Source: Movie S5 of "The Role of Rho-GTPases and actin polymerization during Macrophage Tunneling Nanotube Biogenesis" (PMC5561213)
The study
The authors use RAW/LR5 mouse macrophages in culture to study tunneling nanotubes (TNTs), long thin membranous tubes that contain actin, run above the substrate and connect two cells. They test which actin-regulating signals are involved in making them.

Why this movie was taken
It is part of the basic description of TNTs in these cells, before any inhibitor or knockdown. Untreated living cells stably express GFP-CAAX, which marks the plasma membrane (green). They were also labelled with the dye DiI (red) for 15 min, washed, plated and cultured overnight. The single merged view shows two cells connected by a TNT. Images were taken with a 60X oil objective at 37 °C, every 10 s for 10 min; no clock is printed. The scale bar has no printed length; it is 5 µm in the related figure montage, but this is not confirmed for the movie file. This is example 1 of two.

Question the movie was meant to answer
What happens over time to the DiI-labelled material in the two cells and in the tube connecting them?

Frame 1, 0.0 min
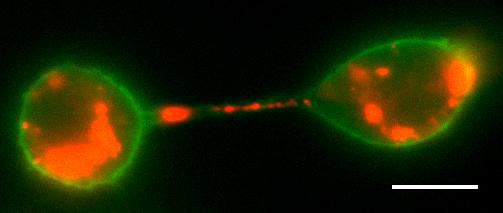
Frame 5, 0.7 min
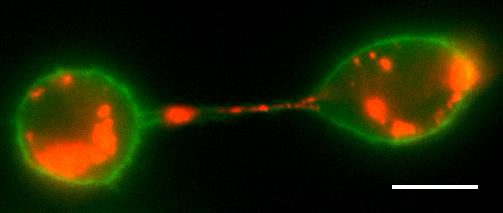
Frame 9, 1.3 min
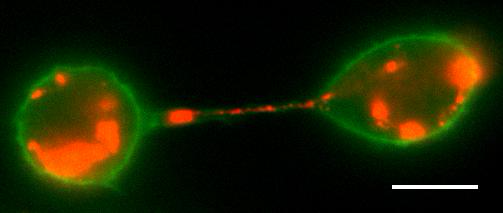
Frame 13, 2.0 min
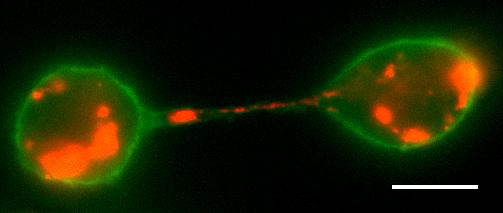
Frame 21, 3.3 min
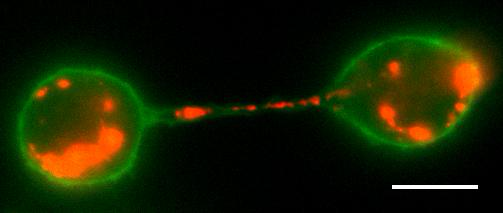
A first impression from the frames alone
The nanotube lengthens almost entirely at the round cell's end, while the DiI-bearing segment shifts as a unit. Seen: the stretch between the round cell and the large DiI body grows from about 2 to about 5 µm (if the bar is 5 µm). The spacing from that body to the main puncta ahead hardly changes between 0.0 and 10.0 min, although it varies in between. The new stretch is GFP-CAAX-positive and nearly free of DiI. Known: after overnight culture much DiI has been internalized, so freshly drawn plasma membrane could be DiI-poor. Inference: membrane is drawn out of the round cell, while the DiI segment behaves as if held to the tapered cell. Uniform stretching does not fit.

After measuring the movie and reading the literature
Nanotube grows at one end as cargo retreats
In one pair of joined macrophages, the dye-filled part of the connecting tube moved away with the cell that was pulling back, keeping its spacing, while the dye-free stretch beside the other, stationary cell doubled in length; where the new membrane came from was not tested.

The key test is missing: no fixed mark on the membrane exists in these movies, so where new membrane enters the tube is inferred, not seen. What follows concerns one tube, with one partial comparison.

Two macrophages are joined by a tube holding a large DiI body near the round cell and a row of puncta running to the tapered cell. The round cell stays put (at most 0.3 px in x). The tapered cell withdraws its point by about 37 px. The tube lengthens 21%, unevenly. The stretch from round cell to DiI body doubles, 47.7 to 99.3 px; spacing from the body to three puncta changes by -7 to +2%; the stretch from last punctum to tapered cell shortens 37%. Even stretching is ruled out. The observation is confirmed, but the segment is not rigid: p2-p3 grew 27%, and the body broke up.

That the segment is coupled to the tapered cell is supported by shared jitter with that cell's edge (r 0.72-0.75, above every time-shifted control). Against simple attachment, the DiI marks moved 12-19 px farther than that edge, and one round-cell rim correlated weakly with a punctum (0.35, null maximum 0.33).

That membrane leaves the round cell is less secure. Three of three GFP edge bumps drift toward the tapered cell, but none matches the cargo closely, two paused first, and the bright stem at the round cell did not lengthen after about frame 26. Tube GFP rose with length, but that measure is contaminated. Cargo sliding within the tube remains a serious rival.

In the second DiI movie the DiI-free stretch also grows on the far-cell side, so that part holds in 2 of 2. The DiI column compacts there (rear 67 px, front puncta 8 and 21 px), so movement as a unit holds in 1 of 2. Both movies would also suit a DiI-rich process withdrawing from a joined, dye-poor partner, in line with the intertwining precursors the authors describe; no junction is resolved.

Fig. 2e shows this movie and reports only DiI transfer. The nearest paper opened shows HEK293 nanotubes elongating as cells migrate, with bleached actin marks moving. What is left as new is the one-ended strain pattern in one macrophage tube. It is a caution for these two examples: some apparent transport may be towing or withdrawal. Bleached GFP-CAAX marks would decide.

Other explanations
1. Cargo train sliding along largely stationary membrane, tube lengthening at the tapered end as that cell withdraws. For: cargo outran the tapered edge by 12-19 px, the stem end stayed put, bumps 2 and 3 paused. Against: body-p1 and body-p2 spacing kept, jitter shared with the tapered edge, all 3 bumps drift the same way. ~30%.
2. Two joined or intertwined processes, the DiI-rich one belonging to the tapered cell and withdrawing. For: S6, where a DiI column shrinks into the upper cell as green-only membrane from the lower cell takes its place, and the paper's statement that precursors intertwine. Against: no junction resolved; both S5 cells carry DiI and GFP. ~35%, overlapping with towing, so these figures do not sum to one.
3. Uniform stretch: rejected, ~2%.
4. Stage drift: rejected, ~1%; focus change could still affect brightness.
5. Bleaching alone making the gap: rejected; the DiI trailing edge moves 154 -> 212 px. Bleaching is real: round-cell red fell by about half.

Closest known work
Nearest opened: PMC9551289. HEK293 TNTs elongate as cells migrate (0.35 um/min when stable), and bleached LifeAct marks move 0.26 um/min at both middle and end. Same: an existing tube lengthens while internal marks translate. Different: actin, not membrane or cargo; the passages read do not say which end gains length. Left as new: only the one-ended strain pattern with DiI cargo in one macrophage tube, plus a partial echo in S6.
PMC11035862 (opened): cargo speeds and bulges in H28 TNTs, no reference to cell edges in the passages read.
PMC13237313 (opened): review, dislodgement as a formation mode.
PMC13410376 (opened): dislodgement mentioned in amoebae, not tested.
PMC6334941 and PMC8230032 (abstracts only): theory of cargo in pulled tethers; neutrophil tethers.
PMC5561213: source paper.

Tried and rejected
Drift, uniform stretch and repeated frames (all frame differences nonzero) rejected. Body size and red mass not used, because of saturation and bleaching. Green kymograph diagonals not used, because of possible DiI bleed-through; edge bumps used instead, with mixed outcome. Width-based tip and stem positions are noisy before about frame 20 and were not used there; the GFP bleaching estimate was noise-dominated. S7-S9 cannot test the claim. Not run: fixed membrane marks, photobleaching, actin label.

